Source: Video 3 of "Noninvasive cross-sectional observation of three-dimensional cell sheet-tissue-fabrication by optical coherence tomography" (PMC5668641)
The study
The authors use optical coherence tomography (OCT), a label-free method that images cross-sections of living tissue in real time, to follow cultured cell sheets (cells plus their own matrix, no scaffold) during handling and layering.

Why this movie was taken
It is part of the work on cardiac sheets. Neonatal rat cardiac cells were grown as a sheet on a temperature-responsive culture dish, whose surface switches between hydrophobic and hydrophilic with temperature; sheets are normally harvested by moving the dish from 37 °C to 20 °C. Here one sheet on such a dish is filmed in side view while the temperature decreases. Single greyscale panel; brightness is OCT signal, with no stain. OCT resolution is about 9 µm vertically and 20 µm horizontally. Playback is at real-time speed, with two breaks marked "Time-gap" whose lengths are not given. The two frames checked show no clock or scale bar.

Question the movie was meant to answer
How do the shape, position and motion of the cardiac cell sheet, and its contact with the dish, behave over time as the temperature decreases?

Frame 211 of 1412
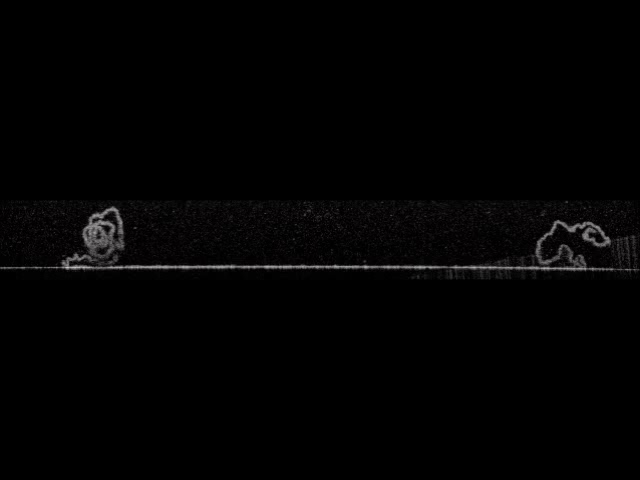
A neonatal rat cardiac sheet is a thin tissue of cardiomyocytes, usually mixed with fibroblasts, held together by cell junctions and its own matrix. In such sheets generally, gap junctions synchronise beating and actomyosin maintains tension that dish adhesion resists. On temperature-responsive dishes, typically grafted with poly(N-isopropylacrylamide), cooling below about 32 °C hydrates the polymer (PMC5983614). The surface loosens its hold on adhesion proteins while junctions and matrix survive, so the sheet releases whole and its tension can shrink and curl it. The experiment asks how this release proceeds, and whether the freed tissue moves.

Here release is under way at two places. On one side the tissue has wound into a multilayered roll, its separate turns resolved around narrow fluid gaps; a wrinkled strand runs from its base to the dish and probably still tethers it. On the other side the tissue arches above the surface in looser folds, with a curled free edge and feet touching the dish. These layers remain continuous over long stretches, showing that cohesion outlasts adhesion. Between them the dish line is thicker and brighter than beyond either mass, so a flat layer probably still lies on the dish and joins them as the two lifted margins of one sheet. One frame cannot show beating.

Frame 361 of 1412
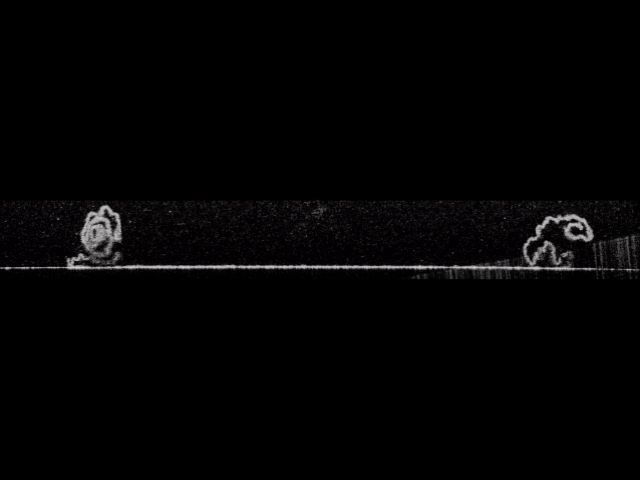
The cardiac sheet is beating. The roll and the looser arch swing gently toward each other and apart again about once every 35 to 40 frames, while the bare dish beside them stays still. Opposite movements of the two sides are what a contraction across one sheet would give, and not what a bumped dish or drifting medium would give. The small indrawings of the arch's curled edge that reverse are these beats.

Slower change accumulates on top. The roll's crest shifts and it becomes slightly more compact, and the outer end of its wrinkled strand moves toward it, so that strand is a yielding contact rather than a fixed anchor.

Near the end the arch makes an inward stroke several times larger than the earlier ones. Its crest rounds, the curl bends further under, and the small outer foot becomes indistinct. It starts where the next beat was due, so a contraction probably pulled the tissue over a contact that was giving way; fluid motion is less likely. Whether the arch springs back will separate a large beat from lasting release.

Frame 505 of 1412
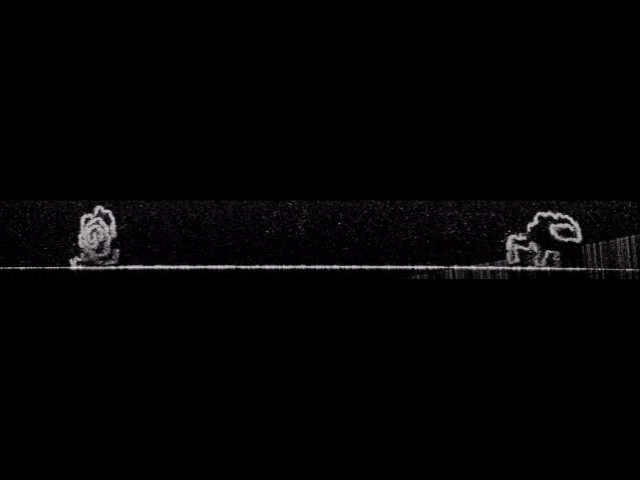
The cardiac tissue keeps what it gains while it goes on beating: the arch does not spring back from its large stroke but ratchets further toward the roll, moving inward over several images, recoiling a little, then moving in again with each beat. The earlier shift was therefore at least partly lasting release. Its inner fold lifts slightly clear of the dish and buckles into an angular pleat, while the middle and outer feet slide along, still at or near the surface. The outer foot I thought might be lifting is distinct again, so its fading was no proof of detachment.

The arch's free edge curls until its tip meets the overlying layer, enclosing a fluid pocket. This pocket narrows on the strongest inward stroke and partly reopens on the recoil, so a brief contraction is superimposed on slower shortening.

The roll narrows and its body leans away from the arch as its strand draws in. In the beats the two masses swing in opposite directions, but in the slow drift both go the same way, so mutual pulling explains the beat better than the drift. Local tension is likelier for the drift, with out-of-plane pulling possibly contributing.

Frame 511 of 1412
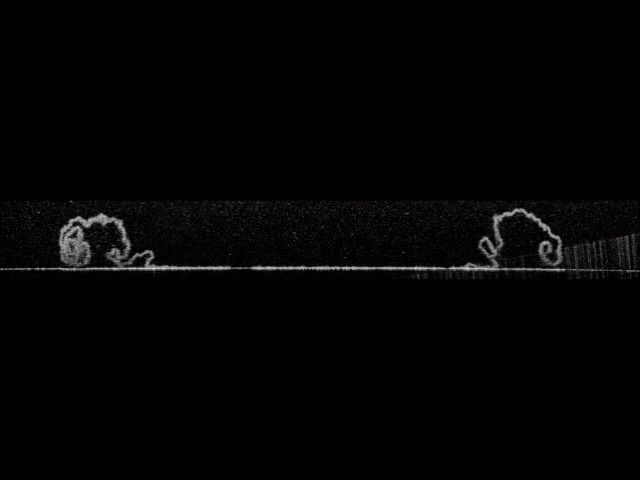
The cardiac sheet now appears to be peeling from its margins inward while its middle stays on the dish. The switch falls between near-identical neighbouring frames, so it almost certainly spans one of the unmarked-length time gaps, and its speed cannot be read as contraction.

A thicker dish line, probably flat tissue, joins the two masses and is thinner beyond them. The points where the layer leaves the dish have retreated toward the centre on both sides, supporting one sheet with two lifted margins.

At the former roll, a smaller coil sits low and farther outward, and a tall loop and small buckle link it to the flat layer. Newly freed tissue, perhaps with some unwinding, probably supplies that slack. Opposite, the folds have opened into one high arch whose free edge curls tightly near the dish. A short dim break has appeared in the central line, where the line was unbroken before. Its signal falls to that of bare dish, so it is probably a hole in the flat tissue rather than mere thinning. A shifted slice could also contribute.

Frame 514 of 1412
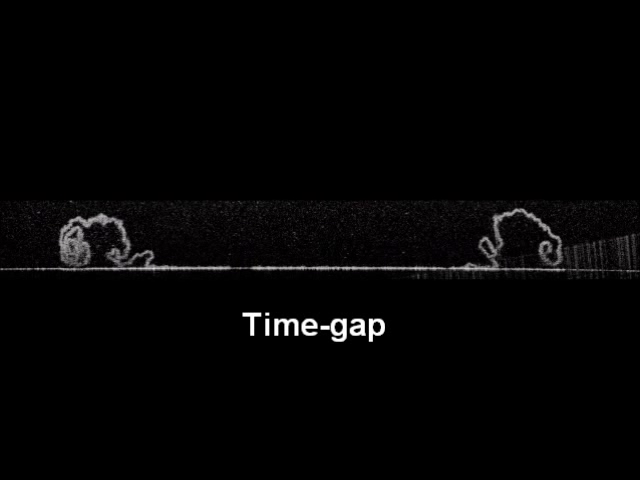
The cardiac sheet shows no change over these three frames: both lifted margins keep their coils and arches, and the central layer stays on the dish with its dim break in the same place. This stillness says nothing about whether the cells are beating or have paused. The interval is very short, and even the fine speckle of the medium repeats, so this is probably a held image.

The "Time-gap" label appears just after the abrupt change in tissue shape, supporting my reading that the change spans omitted time. Release and remodelling between the two shapes could therefore have been slow, with adhesion loosening progressively as the polymer hydrated and tissue tension curling each newly freed margin. That sequence is inferred, because the omitted part is not shown. Live frames after the break will be needed to tell whether the attached centre keeps peeling and whether the arches twitch.

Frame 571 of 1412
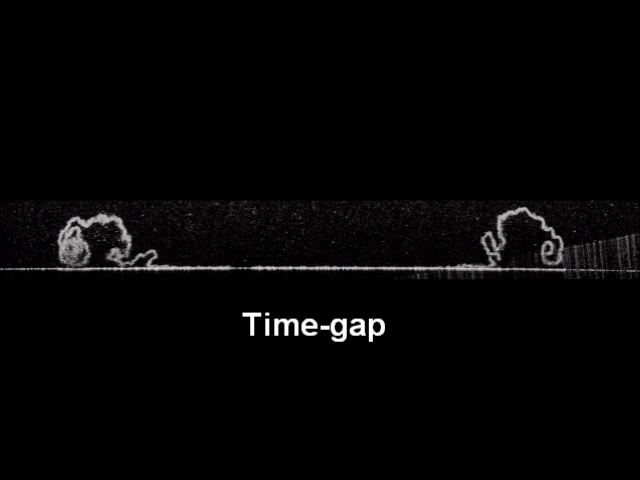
The cardiac sheet is now live again, since the speckle in the medium changes, and it completes about one and a half beats: the coil and the opposite arch swing toward each other, then apart, while the bare dish stays still. The rhythm seen before the omitted stretch has therefore survived it, and the two freed margins still work together through the tissue between them.

Tissue lost from the dish can bend and slide, whereas the central layer barely retreats at either end and its dim break stays put. Peeling is therefore slow on this short real-time scale.

On the coiled side, the small buckle beside the flat layer creeps toward the centre and the loop's inner limb ends slightly closer to it. On the other side, the arch's crest drifts outward, its inner buckle stands more upright with a sharper lower fold, and the free-edge coil looks a little more open. A low ripple at the arch's foot spreads slightly inward. Both margins probably redistribute slack under tension, on top of the small swing of each beat.

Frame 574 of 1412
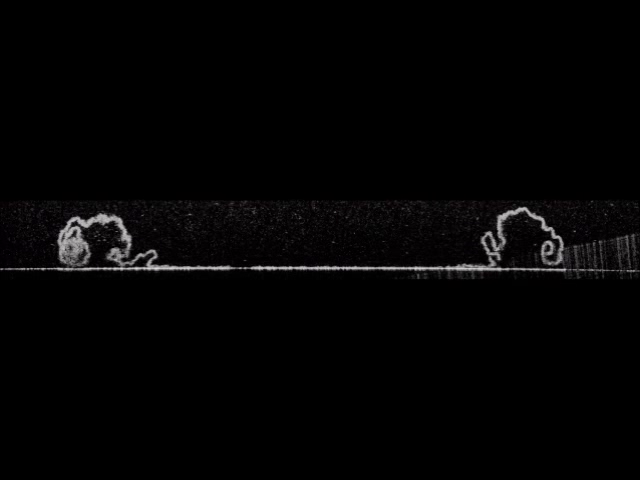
The cardiac sheet does not visibly change over these three frames: both margins keep their coils and arches, and the central layer stays in place, with its dim break as thin and beaded as before. Only the "Time-gap" label goes. The tissue keeps its shape across that switch, so the label's disappearance marks no new skipped stretch of release.

The medium's fine speckle also repeats, so these are probably near-duplicate images and cannot show whether the cardiomyocytes are beating or resting. The sheet therefore remains partly released, its freed margins bent by what is probably tissue tension while the middle still appears to be held by the dish. Whether continued cooling loosens that remaining contact has to be judged from later frames.

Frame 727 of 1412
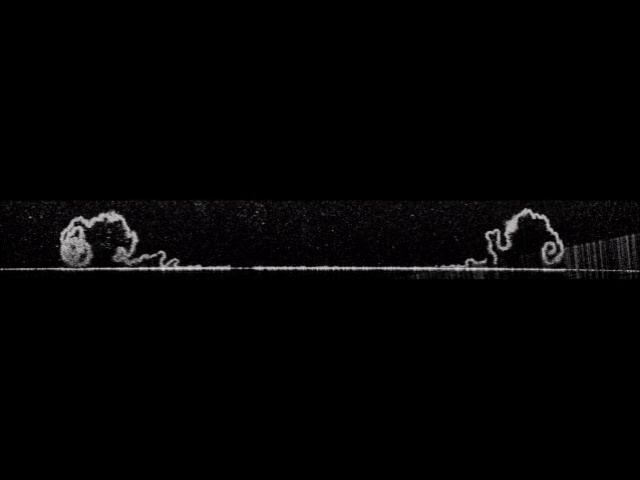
The cardiac sheet is now peeling inward from both margins in live footage, so the release inferred across the gap is seen directly. New ripples lift at the inner edge of each freed margin, on ground where the layer lay flat before, while the middle and its dim break stay put. Cooling has probably weakened adhesion at these fronts enough for tissue tension to buckle the layer off the dish.

The two sides use their new slack differently. On the coiled side, the arch's inner limb and base creep toward the centre as the single buckle becomes a low wavy strip. Opposite, the pleat unfolds into a longer leg and the free edge winds into a clearer spiral. The leg looks separated from the newly lifted strip, but a steep or out-of-slice link could hide there, so I would not call it a tear. A dense patch that forms and persists on this arch's shoulder may be compacted or overlapping tissue.

The sheet beats about four times meanwhile, once every 37 frames or so, the two margins swinging toward each other and back. Each swing recoils, but the peeled ground is never regained, so sustained tension works alongside the beats.

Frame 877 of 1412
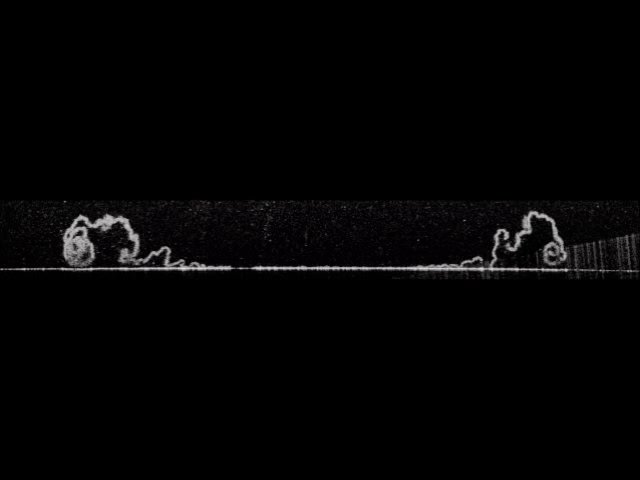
The cardiac sheet keeps peeling slowly from both margins while its middle holds. Low ripples reach a little further inward on each side, and the dim central break stays in place. Adhesion probably fails piecemeal at these fronts, with tension buckling each newly freed length.

On the coiled side, the wavy strip gathers early into one peaked fold, then changes little; the coil and the arch's base creep toward the centre, carrying slack inward. Opposite, the arch's crest drifts outward and the pleat's top rounds and tilts outward over a foot still near the dish. The free-edge spiral settles lower. The dense shoulder patch blurs, re-forms, then narrows late to a steep single layer, so it was probably overlapped tissue unfolding or passing through the slice.

At the end, the lifted strip's outer end rises and a clearer gap separates it from the leg. That strengthens the case for a tear, though an out-of-slice link remains possible. The beat continues at the same pace, about one swing every 37 frames, clearest in the coil and in mirrored form in the opposite arch.

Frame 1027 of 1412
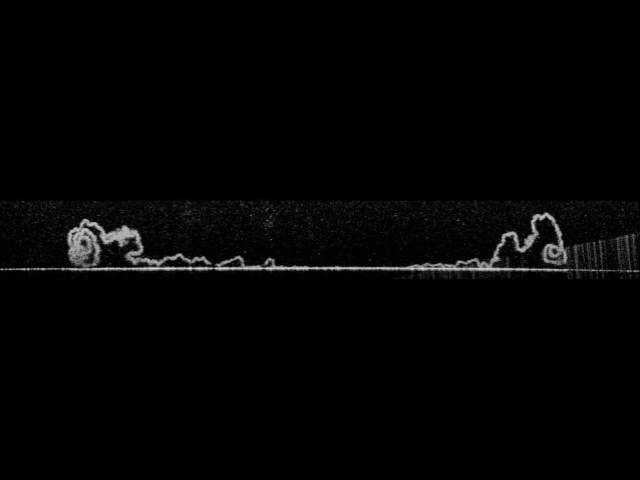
Release now spreads fastest from the coiled side, where tissue that still looked fixed slides across the dish and closes the dim break. The break's coil-side edge creeps a little at first, then jumps most of the way across in a surge and continues until it reaches the facing edge, which lifts as a small buckle. A dim stretch that closes as tissue slides over it was a real hole in this slice, showing bare dish. The flap bounding it lay flat yet could slide, so contact there was already weak, and tension probably overcame it in patches.

Behind the moving edge the tall fold flattens into several small waves, sharing out its slack. A narrow gap opens there between two wavy segments; it could be a tear or an out-of-slice link.

The arch beside the coil sags, then gathers into a dense knot, as the coil shifts inward against a nearly stationary inner limb. Tissue is therefore compacting or overlapping here, probably under sustained contraction.

Opposite, peeling is modest; the pleat widens into a second arch. Its leg now meets the lifted strip, weakening my earlier case for a tear. The two margins keep beating in opposite directions about every 37 frames.

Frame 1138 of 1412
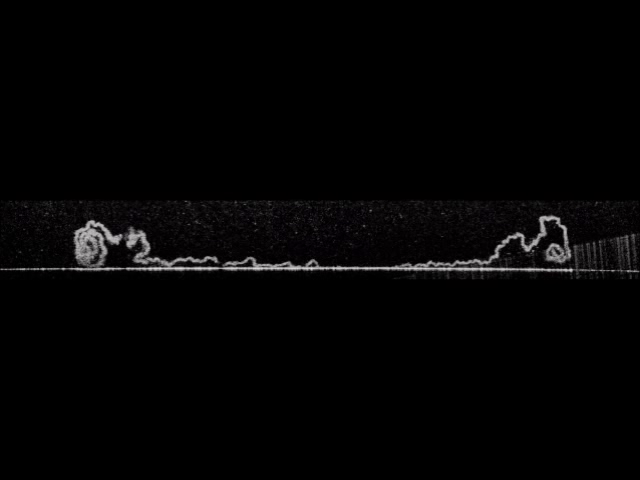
The cardiac sheet keeps losing its hold on the dish, mainly from the coiled side. The leading fold there hops inward and flattens, and a small new buckle lifts well ahead of it. The stretch behind the fold, where the hole's edges had met, rises just clear of the dish, while the stretch between fold and buckle stays low. The front then nearly pauses, so release probably goes in bursts as patches of adhesion fail. Opposite, the front advances only slightly and its ripples even out. The flat, apparently attached middle is now about half as long.

The coil and the arch's inner limb both shift inward, suggesting tension is drawing slack toward the centre. The dense knot splits into two lobes whose gap narrows, then reopens: thinning, a tear or tissue leaving the slice could explain this. The gap in the wavy strip travels inward with its edges, so it belongs to the tissue, though it may be bridged out of slice.

On the other side, the second arch slumps outward into a sloping shoulder and the outer arch squares off around its persistent spiral. The beat is still there, about every 37 frames, the coil and the opposite arch swinging in opposite directions.

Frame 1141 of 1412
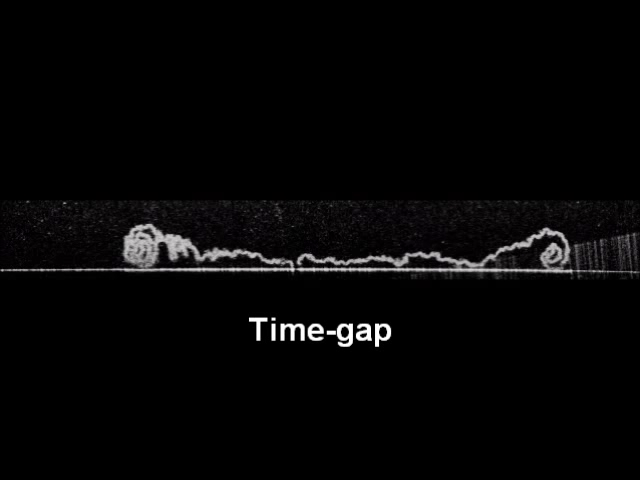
The cardiac sheet has now let go of the dish along most of this slice, including the middle that had still looked attached. A wavy layer with fluid beneath it runs between the two coiled margins. It dips to the dish near a central break and at the foot of the far arch, which may be the last contacts. The switch is abrupt and carries the "Time-gap" label, so the release itself was omitted and its speed is unknown.

The first coil has shifted well inward while the opposite spiral has barely moved, making the sheet about a tenth shorter end to end. Sustained tension probably gathered the freed tissue, perhaps against firmer contact at the far side. The two lobes beside the coil have joined into one pleated mass, making a complete tear there unlikely, and the opposite arches have smoothed into one slope.

The dish line stays thick beneath the lifted tissue and has thinned where the coil used to lie, so its thickness reports overlying tissue rather than adhesion. The central break could descend from the gap in the wavy strip or from the hole whose edges had met, or be an out-of-slice fold.

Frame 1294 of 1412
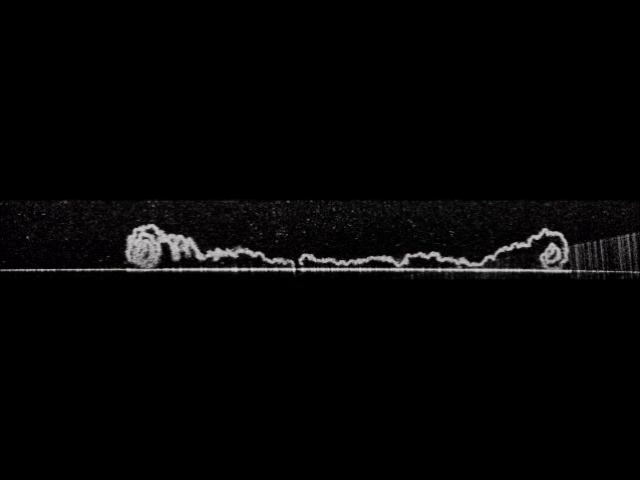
The cardiac sheet, now mostly free, has almost stopped changing shape but has not stopped beating. The first coil and the layer beside it swing toward the centre as the opposite spiral swings the other way, then all recoil, about once every 45 frames. That is slower than the 37 or so before the gap, as cooling would be expected to make it, although the temperature is not shown. The swings are small, and the bare dish does not share them. The freed tissue therefore remains active, and the two sides still contract in step despite the central break, so the tissue is probably bridged outside this slice or paced together in another way.

The net trend is slight: the first coil creeps inward and the opposite spiral draws in still less, shortening the sheet by well under a hundredth. Most of the earlier gathering therefore belongs to the omitted time; tissue tension is probably nearly balanced by bending stiffness and the last contacts with the dish.

The central break neither widens nor heals. Its coil-side edge still bends down to the dish, while the facing edge curls under and ends just short of it. Such downturned edges could be torn margins or a fold joined outside the slice. The far arch's foot also stays put, probably a remaining contact.

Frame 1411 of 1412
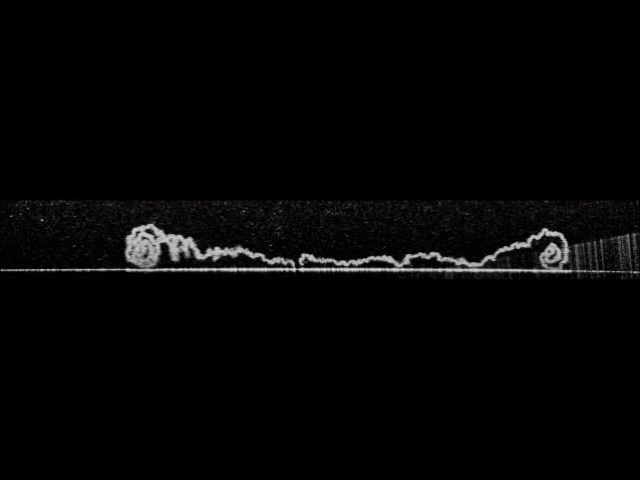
The released cardiac sheet now holds its shape while small beats go on. The layer between the first coil and the break still swings inward and back about once every 45 to 50 frames, but the rhythm of the coil itself is less regular and harder to follow than before. The beat may be weakening in the cold, or the swings may simply be too small to resolve well. Persistent beating shows that some cardiomyocytes have stayed alive and excitable through release.

The first coil's inward creep continues, but it is barely detectable. Tissue tension is probably balanced by bending stiffness, packing within the coils and the last contacts. Both coils, the waves between them and the foot of the far arch stay in place, and the central break neither widens nor closes, so whether it is a tear or an out-of-slice fold remains open.

The pleats beside the coil blur and sharpen from frame to frame without a trend. The movie ends with a gathered, mostly freed sheet, and its final detachment is not shown.

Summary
Cardiac cells, held together by junctions and matrix, pull on a dish whose polymer, in other work, loosens its grip when cooled. Here that balance failed at the margins first, in a sheet that kept beating. The opening footage (frames 211–505) showed a coiled and a folded margin creeping, sliding and swinging toward each other about every 35 to 40 frames, with a flat layer probably still joining them. After an omitted stretch (frames 505–511), two higher margins flanked a shorter flat middle with a hole in it. Live footage then showed peeling: new ripples rose at both inner edges by frame 727, tissue slid across the hole and closed it by about frame 1030, and release from the coiled side spread in bursts to frame 1138. A second omitted stretch (frames 1138–1141) hid the freeing of most of the middle and a shortening of about a tenth. The sheet then nearly stopped changing shape (frames 1141–1411), while small beats went on. The gaps have no stated length, so total time and overall rates are unknown. Sustained cell tension probably drove the gathering, but neither force nor temperature was measured.

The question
The movie answers this partly. Contact is lost from both margins inward, faster on the coiled side (frames 511–1138), and most of the sheet stands off the dish by frame 1141. Shape goes from a flat layer with curled margins to a wavy layer between two coils (compare frames 511, 727, 1138 and 1411). Position changes unevenly: in the live peeling (frames 511–1138) the first coil moves inward while the opposite spiral drifts slightly outward, so the sheet hardly shortens; most shortening falls in the second gap, when the first coil moves well in and the spiral barely moves. Motion is slow creep and buckling with a beat on top: the two sides swing in opposite directions about every 37 frames while peeling and about every 45 once mostly free, while bare dish beside them stays still. The large stroke before frame 361 was partly lasting release. Release temperature, full kinetics and final detachment are not shown.

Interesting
1. Both free margins appear to curl toward the face that lay on the dish (frames 511, 1411). Tension may be stronger on the basal side, through stress fibres or matrix. I am moderately sure of the direction, much less of the cause. Test with a marker on one face, and with blebbistatin or fibroblast-depleted sheets.

2. The beat persists through release, stays coordinated between the far margins, and is about a quarter slower at the end (frames 514–1132 against 1141–1411). Cooling is the likeliest cause of the slowing; lost dish support or tiring cells could add to it. I am confident of the rhythm, fairly confident of the slowing, and unsure of its cause. Test with calcium imaging and a logged temperature, then rewarming.

3. Release advances in bursts from one side, and later shortening is lopsided (frames 877–1141). Adhesion may be patchy, or one side may pull harder; uneven cooling or polymer could also explain it. The asymmetry is fairly clear in this one slice. Test with volumetric OCT, temperature mapping and rotated dishes.

4. A hole in the flat tissue closed as its edge slid across bare dish (frames 877–1030), so tissue can lie flat and yet hardly be held. A central break after release neither widened nor closed (frames 1141–1411); it may descend from that hole, from a second gap in the lifted strip, or be a fold joined outside the slice. I am confident of the closing, not of the link. Test with volumetric OCT, then histology of the same region.

